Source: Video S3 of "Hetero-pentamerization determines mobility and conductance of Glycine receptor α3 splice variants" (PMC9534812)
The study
The authors express the long (L) and short (K) splice variants of glycine receptor α3, tagged with fluorescent proteins, in HEK293 cells, and use fluorescence microscopy and patch clamp to study how the receptors move, assemble and conduct.

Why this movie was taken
It is one of three versions comparing ways of choosing pixels for temporal image correlation spectroscopy (TICS). Here the whole-cell mask is used; the other two versions also remove high-intensity regions. Single panel: a living cell at room temperature, bottom membrane imaged by TIRF. Grey signal is the tagged receptor, most likely eGFP; which variant is shown is not stated (probably L). The red overlay appears to mark pixels left out of the analysis, outside the hand-drawn cell outline. 400 frames; the methods give 80 ms per frame, so about 32 s. Pixel size 150 nm; the white bar is unlabelled, about 10 µm by pixel size.

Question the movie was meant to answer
How does receptor signal at the bottom membrane behave over time when all pixels of the cell are kept?

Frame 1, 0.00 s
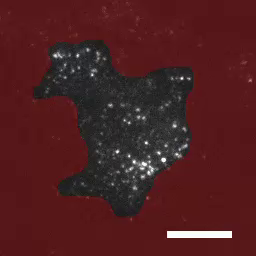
This HEK293 cell is making glycine receptor α3, a chloride channel built from five subunits around a central pore. Receptors assemble in the ER, travel through the Golgi and reach the plasma membrane in vesicles; once there, they can diffuse, cluster or be internalised. In other work, the L variant, which carries an extra stretch in its large intracellular loop, clusters more than K. TIRF lights only the lowest 100–200 nm or so, so the tag reports receptors in the adherent membrane plus any in vesicles just above it. TICS will ask how quickly the signal at each pixel loses its memory as receptors move, here with every pixel of the cell kept, so bright, slow structures can weigh heavily on the result.

At the start, the receptor is already split into two pools: a faint, grainy signal across the footprint, probably dispersed receptors plus camera noise, and many compact puncta close to the resolution limit. The puncta crowd near one margin and in a separate lobe, and a few line up in a protruding corner, while the central membrane is sparser. Their unequal brightness suggests different receptor numbers or different depths. One frame cannot tell membrane clusters from vesicles; their motion should help.

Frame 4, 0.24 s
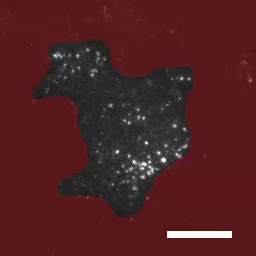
The bright receptor puncta are held in place over this quarter of a second. The crowd near the margin, the brightest spot beside it, the row in the protruding corner and the pairs in the central membrane all keep their positions to within about a pixel (150 nm). A vesicle carried by a motor at around 1 µm/s, a typical speed in other cells, would have moved about 240 nm, so these puncta are probably not on fast transport runs. Clusters confined in the membrane, clathrin-coated pits, or docked or tethered vesicles would all fit, and so short a stretch cannot separate them.

The faint signal between puncta changes its grain from frame to frame, and a few dim spots, such as those in the lower extension, weaken. Dispersed receptors may be moving there, but camera noise and video compression could do the same, so I would not call it receptor loss. For TICS, the puncta contribute signal that barely decays over these first lags.

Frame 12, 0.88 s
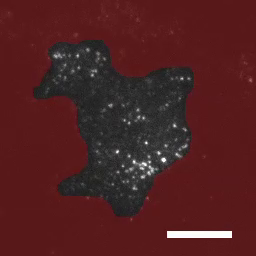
The bright receptor puncta remain anchored through this longer stretch, which tightens the case for confinement. The brightest spot near the margin, the crowd beside it, the row in the protruding corner and the central groups all stay within about 150 nm of where they were. A receptor assembly diffusing freely at 0.1 µm²/s, a plausible rate for a mobile membrane protein, would typically wander about 0.5 µm in 0.64 s. Staying this close puts these puncta nearer 0.01 µm²/s or below, probably because a scaffold, coat or tether holds them. At synapses receptor clustering is governed by the β subunit (PMC4060558). The background names only α3, so the anchor here is probably something else.

Not all receptor signal is held. On the crowd's outer side a dim spot shifts by about 1 µm toward the crowd's outlying puncta over the first 0.9 s, so a mobile population is already present beside the anchored one; it could be one or a few receptors in the membrane, or a small vesicle. No bright punctum merges or disperses, so neither fusion nor internalisation is evident.

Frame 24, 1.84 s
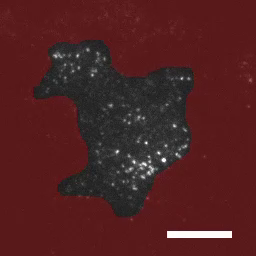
Most receptor puncta stay confined for another second, but the dim population is beginning to show turnover. The brightest spot near the margin, the crowd beside it and the row in the protruding corner again hold to within about a pixel, extending their confinement to nearly 2 s.

In the central membrane, a faint receptor spot becomes distinguishable about 1 µm from an isolated bright punctum at around 1.4 s and persists to the end of the interval. In the group above it, one punctum weakens while a dim neighbour becomes clearer, without a visible track linking them. A vesicle settling deeper into the TIRF field, or a few mobile receptors becoming trapped, could explain the new spot. It shows no flash or spreading halo, so fusion with the membrane is not supported, and focus or noise may contribute to the weaker changes.

For TICS, such slow arrivals and intensity changes would add correlation loss that need not come from lateral diffusion.

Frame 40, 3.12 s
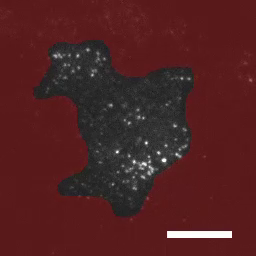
The dim central receptor spot near the isolated bright punctum has only a brief bright phase. It is strong from about 1.5 to 2.7 s, loses about half its signal by 2.9–3.0 s and is a weak smudge at 3.12 s, while another dim spot right beside it stays visible. The isolated punctum keeps its brightness, so bleaching or a field-wide focus change is unlikely to explain the loss. Mobile receptors pausing at this site for a second or so, or a vesicle that came near the membrane and withdrew, would fit; without a clear path in or out the two cannot be told apart yet. With no flash or outward-spreading signal, delivery by fusion remains unsupported.

The brighter puncta near the margin and in the protruding corner keep their places, extending confinement past 3 s. One member of the central group also weakens while its neighbours persist. The whole-cell TICS signal therefore mixes long-lived, nearly immobile structures with second-scale exchange in the dim population.

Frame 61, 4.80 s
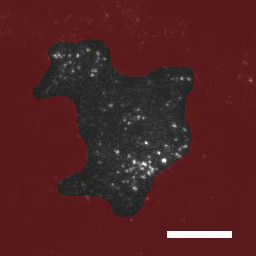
A dim receptor spot now visibly travels through the membrane plane or just above it. Signal strengthens again at the dim central site from about 3.4 s, then between about 3.9 and 4.3 s part of it streaks across to the isolated bright punctum, about 1 µm away, and lingers beside it to 4.80 s, while weaker signal stays behind at the old site. So that site can hold more than one receptor structure, and some of what it holds can leave sideways. A move this short could be diffusion followed by capture, or a brief directed run; it is too short to decide.

The isolated punctum beside the crowd is by now nearly a fifth dimmer than in its first second, with little change in width or place. Other puncta have lost smaller and unequal amounts, and the brightest spot cannot be used as a reference because it is close to display saturation. Bleaching of retained receptors, perhaps with some local loss, is therefore likelier than a cluster coming apart. Most bright puncta remain confined, nearly 5 s in, and no signal spreads outward as fusion would require.

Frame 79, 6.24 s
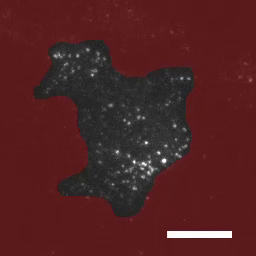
The mobile receptor spot that reached the isolated central punctum stays near it through this interval. It hovers within about 1 µm, often as a dim point on the side facing its old site, without merging for good. The isolated punctum is also slightly brighter than before the visit, as overlap with a guest would produce. This is what transient trapping near a retained structure would look like, although a vesicle held on a short tether would behave the same way.

The punctum beside the crowd holds the lower level it had reached by 4 s; its small ups and downs are no larger than those of its neighbours, so neither receptor release nor recapture can be read from them. A dim member of the central group, present in the first two seconds, is now barely distinguishable.

The brightest spot has crept about 0.14 µm from its starting place while most of its bright neighbours have moved far less. Its receptors probably sit on a larger structure with slack in its tether, such as a vesicle or endosome. The crowd and corner row remain confined past 6 s.

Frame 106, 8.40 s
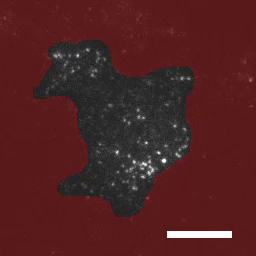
Mobile receptor signal passes between fixed sites. The dim spot that had hovered beside the isolated central punctum stretches back toward its former site from about 6.8 to 7.4 s, and from about 7.6 s a compact dim point sits there. The isolated punctum loses roughly 15% of its signal over the same period, so departure of an overlapping guest probably explains part of its dimming. Repeated stops at one place suggest a site that traps mobile receptors, though a small vesicle returning to the same tether could also do this.

Just inside the edge, a second dim spot closes about 0.9 µm on a bright punctum between the brightest spot and the corner row between 6.5 and 7.4 s and becomes hard to separate from it. The punctum does not become lastingly brighter, so merging is not shown.

Two bright members of the central group gain signal while the isolated punctum dims, which argues against a shared focus change. The crowd and corner row stay anchored past 8 s, and no spreading signal supports fusion.

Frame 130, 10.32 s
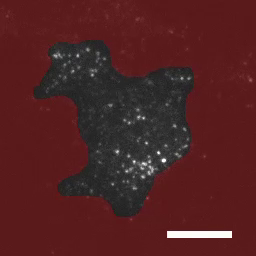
The receptor puncta remain tethered past 10 s, and the dim spot beside the isolated central punctum now stays put. Having arrived at its site by about 7.6 s, it keeps a steady, weak signal through these 2 s, so receptors that were mobile a moment ago have become retained. A trapping site in the membrane or a newly tethered small vesicle would both fit.

The isolated punctum stays compact while its signal drifts slightly down. Most bright puncta are now weaker than in the first seconds, whereas the faint signal between them holds its level. Bleaching would do this if held receptors stay in the illuminated layer while mobile ones are replaced from elsewhere in the cell; gradual release from the puncta is an alternative.

At the cell edge beyond the brightest spot, a paired punctum dims by about a third in place between about 9.1 and 10.3 s. It may be retreating in depth or losing receptors, but nothing is seen to move away or spread, so neither internalisation nor fusion is shown.

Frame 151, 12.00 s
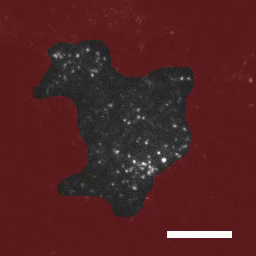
A dim receptor spot can be followed wandering through the sparse membrane between the central group and the corner row. It moves about 1.6 µm overall between 9.2 and 11.7 s, doubling back on the way rather than running straight, which suits diffusion of a receptor or small cluster better than motor transport. It also shows that part of the faint signal between puncta is real, moving receptor and not only camera noise.

On the far side of the central group from the crowd, a dim spot becomes clear by about 11.4 s, roughly 1.1 µm from a brighter one. A mobile spot pausing there or a vesicle settling from above could explain it, and it shows no flash or spreading signal to support fusion. The paired edge punctum that dimmed earlier stays weak, so its loss was not a flicker.

The punctum beside the crowd changes by only a few per cent, no more than other bright puncta. The brightest spot, the crowd and the corner row remain confined to 12 s.

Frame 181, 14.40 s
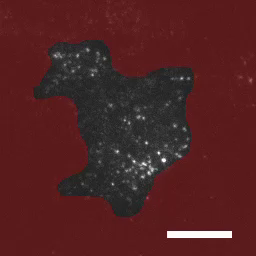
A dim receptor spot moves away from the neighbourhood of the punctum beside the crowd. It is first distinct about 0.5 µm from that punctum at about 12.1 s and by 13.8 s is about 1.8 µm further off, on the side away from the crowd. The punctum itself keeps its place and nearly all its signal, so if receptors left it they were few; a passing mobile spot is equally possible. Either way, lateral movement of dim receptors near a held structure can blur its outline for a moment without any change in depth.

The dim spot that became clear at 11.4 s stays detectable to about 13.5 s, then is faint, making lasting capture of receptors there less likely. The isolated central punctum dims by about 15% around 13–14.4 s and one member of the central group is more diffuse at 14.40 s, while neighbours remain distinct. Within the crowd, faint signal now bridges two puncta, but only in the last frame, so merging or exchange cannot be claimed. The brightest spot and corner row stay confined past 14 s.

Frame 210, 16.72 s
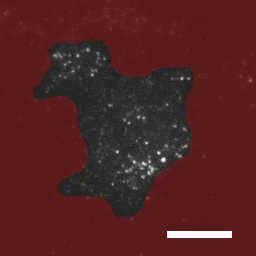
Receptor structures in the crowd keep their separate identities: the faint signal that bridged two puncta at 14.40 s is gone by 16.72 s, leaving both compact at their original sites. A mobile dim structure passing between them or chance overlap of weak signal would fit better than lasting fusion.

In the central group, dim signal can be followed from the member farthest from the crowd to the bright pair below it, about 1.3 µm, between about 15.5 and 16.8 s, appearing as a streak near 16.0 s. Both end points stay in place, so this looks like a mobile receptor passing between held structures; the signal is faint and two separate spots could mimic it. The farthest member is more distinct at times near 15.5 and 16.3 s, and the isolated central punctum regains its brightness by 15 s.

Just inside the edge, between the brightest spot and the corner row, another punctum is bright until about 15.2 s, then weaker from about 15.5 s. It dims in place with no departing track, so retreat in depth or partial receptor loss could explain it. Retention of the bright structures still dominates nearly 17 s in.

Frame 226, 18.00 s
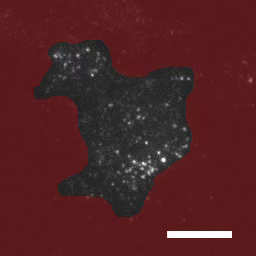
The receptor puncta in the central group keep their sites but trade prominence. The member farthest from the crowd is barely visible at 16.72 s, becomes distinct by 16.96 s and persists to 18.00 s, while one of the brighter pair below it fades by about 40% from about 17.4 s. A focus change or bleaching alone would not push neighbours in opposite directions. Because dim receptor signal had just moved between these sites, arrival and departure of mobile receptors is now as good an explanation as tethered vesicles shifting in depth. No path is seen for this particular fade, so transfer between the two sites is not shown.

The punctum beside the crowd and the brightest member of the corner row also look softer, but mainly at 18.00 s, so slight defocus or noise may explain that. The crowd and brightest spot remain confined. For whole-cell TICS, fixed structures thus fluctuate over about a second while dim spots move among them, and nothing indicates fusion or internalisation.

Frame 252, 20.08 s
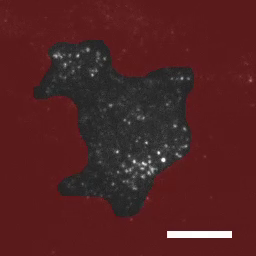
The central group of receptor puncta stays anchored but loses signal unevenly. The brightest member, which was steady until about 16.6 s, is about a quarter to a third weaker by 20 s without leaving its site, while its close partner, which had faded by 18 s, is beginning to recover. The member farthest from the crowd, distinct at 16.96 s, weakens from about 19.3 s and is only a diffuse patch by 20.08 s. Such unequal changes between neighbours about 1 µm apart point to local gain or loss of receptors, or to depth changes of individual vesicles, on top of any bleaching.

On the group's far side from the crowd, dim signal drifts nearly 1 µm from about 18.6 s toward the punctum in sparser membrane without joining it, so mobile receptors are still moving between the held sites.

The punctum beside the crowd is close to its earlier level, supporting noise or slight defocus as the cause of its softness at 18.00 s. The crowd and brightest spot stay confined past 20 s, and no spreading signal indicates fusion.

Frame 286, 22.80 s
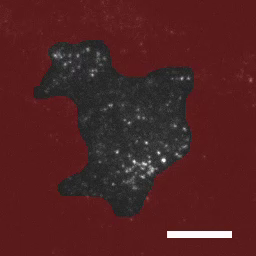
A dim receptor spot settles on the membrane between the central group and the punctum on its far side. Moving dim signal reaches this site at about 20.2–20.4 s, its brightness there doubles, and it then stays to 22.80 s. Lateral arrival followed by retention suits capture of a mobile receptor better than a vesicle dropping in from above, though a vesicle gliding just over the membrane would look alike. Together with another dim neighbour that also strengthens, it makes the far-side punctum part of a short row.

The member of the central group farthest from the crowd, only a diffuse patch at 20.08 s, is a recognisable point again by about 21.4 s, and a brighter member near it regains its signal around 20.5–21.3 s before fading again. Neither leaves its site, and they do not change in step, so a whole-cell focus shift explains them poorly.

Within the crowd, weak signal links two puncta from about 21.4 s to the end. A dim structure may have lodged between them, but both remain distinct, so merging is not shown. The brightest spot and corner row stay confined, with no sign of fusion or internalisation.

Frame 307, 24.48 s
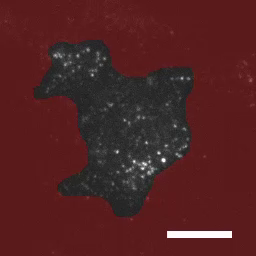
Dim receptor signal leaves one member of the central group's lower pair. A faint tail extends from the member nearer the crowd at about 23.4–23.8 s, and a dim spot first seen close to it at 22.0 s ends about 1.3 µm away by 24.0 s. Over the same period that member loses about a quarter of its signal, while its partner, 0.8 µm away, holds steady, so the two become similar by about 23.5 s. A few mobile receptors escaping from, or passing by, a held structure would explain this more directly than a change in depth. No signal crosses the gap between the two, so transfer to the partner is not supported.

Beside the isolated central punctum, the dim spot that had stayed put since about 7.6 s also becomes restless: it stretches and by 24.4 s its signal is streaking off its site. Retention of dim receptors here lasted about 17 s and was not permanent.

Within the crowd, one member strengthens in place by more than a third from about 23.9 s. The brightest spot and corner row remain confined, and nothing indicates fusion or internalisation.

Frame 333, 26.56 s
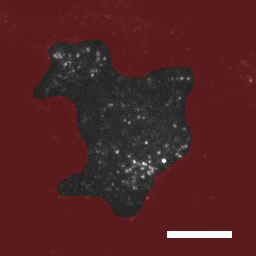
A receptor spot that had been held for some 17 s leaves. By about 24.7 s the dim site beside the isolated central punctum is empty, and a dim spot appears roughly 0.8 µm from it on the side toward the crowd, wandering there until at least 26.1 s. The isolated punctum stays bright and compact meanwhile, so neither focus nor bleaching can account for the loss. Escape from a membrane trap followed by slow diffusion fits best; a small vesicle released from its tether is the alternative. It is a sideways departure, so it gives no evidence of internalisation.

The closest bright neighbour of the brightest spot loses about 15% of its signal between 24.5 and 26 s, and a punctum a little further off fades from about 25.8 s. Both dim in place, so partial receptor loss or retreat in depth remains possible.

In the central group's lower pair the two members are weak around 25.5 s, and by 26.56 s the one nearer the crowd is again the slightly stronger. At the crowd's inner flank, a dim spot becomes clearer by 26.56 s. Most bright structures remain tethered.

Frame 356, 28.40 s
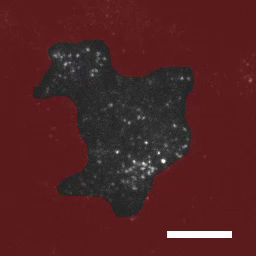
Receptor puncta stay tethered past 28 s, but two near the brightest spot do not regain what they lost. The close neighbour remains at the lower level it reached by about 26 s, though compact, and the punctum a little further off is weaker still. Changes that persist for 2 s at fixed sites fit partial receptor loss or a lasting shift in depth better than a flicker, with bleaching adding a slow decline.

The punctum beside the crowd is compact by 27.2 s and its signal is unchanged, so the extension seen at 26.56 s was brief and probably faint passing signal. The dim spot at the crowd's inner flank fades and returns.

In the central group, several members weaken around 27.8 s and partly recover by 28.40 s; the bright isolated punctum does not share the dip, so a focus change over the whole cell is unlikely.

The brightest spot has slid about 0.1 µm since 24 s, again more than most of its bright neighbours, as a loosely tethered vesicle might. No spreading signal indicates fusion.

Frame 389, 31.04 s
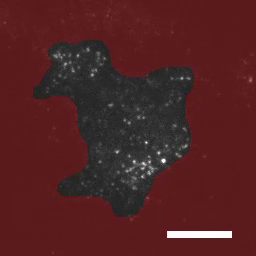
Diffuse receptor signal builds up on the crowd's outer side while the bright puncta remain retained to 31 s. Between the crowd and the punctum on its outer side, a patch about 1.5 µm across that was at its weakest near 11 s brightens steadily from about 26 s and is clearly stronger by 31.04 s, with weak points inside it. It grows gradually, without a flash or expanding ring, so delivery by fusion is not supported. Mobile receptors collecting there, a membrane fold, or a group of vesicles settling toward the coverslip could each produce it. The outer punctum itself has been losing signal all along, as most puncta have, so a transfer between the two cannot be inferred.

Just inside the edge, between the brightest spot and the corner row, a punctum dips slightly at about 29.3 s, partly recovers near 30.5 s and is a little weaker again by 31.04 s, staying at its site. The inner, dim end of the corner row is visible on and off.

The punctum beside the crowd and the isolated central punctum stay compact. The brightest spot is still within about 150 nm of where it began. For whole-cell TICS, such long-lived structures probably produce a slow correlation component, with local fluctuations and mobile dim receptors adding faster ones.

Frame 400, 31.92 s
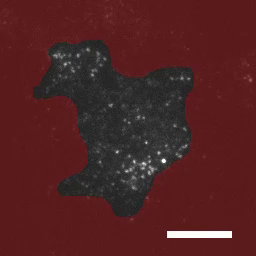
The bright receptor puncta end the recording still tethered, and the system has not changed in kind over this last second. The crowd, brightest spot and corner row keep their arrangement, and the punctum beside the crowd is compact with no clear dip or rise. In the central group the lower pair ends weaker, while a brighter member above it stays distinct, so the sites still vary separately. The diffuse patch on the crowd's outer side remains strong.

Over the whole recording most puncta have lost signal, about a third on average but ranging from almost none to half, while the faint signal between them has held its level. Bleaching of held receptors, with mobile ones replaced from elsewhere, is the simplest account; gradual release would add to it.

Confinement within about 150 nm for some 32 s implies anchoring rather than slow free diffusion, probably by a scaffold, coat or tether. Between these fixed structures dim receptor spots have moved by a micrometre or more in a second or two. With every pixel kept, the puncta should add a persistent correlation that could mask those movers. No fusion or internalisation is clear.

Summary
This HEK293 cell shows two kinds of glycine receptor α3 signal at its lower membrane. Bright puncta, crowded near one margin, in a separate lobe and in a row in a protruding corner, stay within about 150 nm of their places for 32 s, most of them within about 75 nm. That implies anchoring, probably by a scaffold, coat or tether. The brightest spot creeps slowly over about 150 nm, as a loosely tethered vesicle might.

Between them, dim receptor spots move. One leaves a dim central site at 3.9–4.3 s, hovers beside the isolated bright punctum about 1 µm away, and signal returns by 6.8–7.6 s. A dim spot is then held at the site for some 17 s and leaves sideways at 24.3–24.7 s. Others wander 1–2 µm at 9.2–11.7 and 12.1–13.8 s. Spots that can be followed spread at roughly 0.1 µm²/s, although the fastest would be missed.

Most puncta lose signal, on average about a third between 1.6 s and the end, while faint signal between them holds steady. Bleaching of held receptors with replacement of mobile ones is a likely cause, with local loss or depth changes at single sites. No clear fusion or internalisation appears, and TIRF cannot separate membrane clusters from vesicles just above.

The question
The movie answers this largely. With every cell pixel kept, receptor signal is dominated by bright, almost immobile puncta: the frames at 0.00, 4.80, 14.40, 22.80 and 31.92 s show the same brightest spot, corner row and much of the crowd. A rough correlation of the video's grey levels falls by only about 8% between lags of 80 ms and 24 s over the whole cell. Leaving out the bright regions marked in one of the companion versions, it is about seven times smaller and falls by nearly 40%, with about a fifth lost within the first 0.4 s. So the anchored puncta do mask the mobile population. Bleaching and local fluctuations also erode correlation without being diffusion. These values come from a compressed display, not the original data, so they show the direction of the bias and not its true size.

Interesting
1. Dim receptor spots stop repeatedly at the same small sites, for about a second or for many seconds, then leave sideways. Membrane traps would explain this, as would small vesicles on tethers. Movement is certain, the identity of the movers is not. Single-molecule tracking of surface-labelled receptors, at higher frame rate, would test it.

2. A diffuse patch on the crowd's outer side weakens until about 11 s, then brightens, most clearly from 26 s to the end. Receptors may be collecting there, or the membrane or vesicles may be coming closer to the coverslip. Confidence in the rise is high, in the cause low. A membrane dye imaged alongside would separate these.

3. The corner row stays aligned throughout. Receptors may be held along a cytoskeletal fibre or adhesion. The alignment is clear, the cause is a guess. Co-imaging actin, microtubules and paxillin, then perturbing each, would test it.

4. Puncta fade while the faint signal does not. If bleaching is the cause, halving the illumination should halve the fading rate; if receptors are being released, it should not.

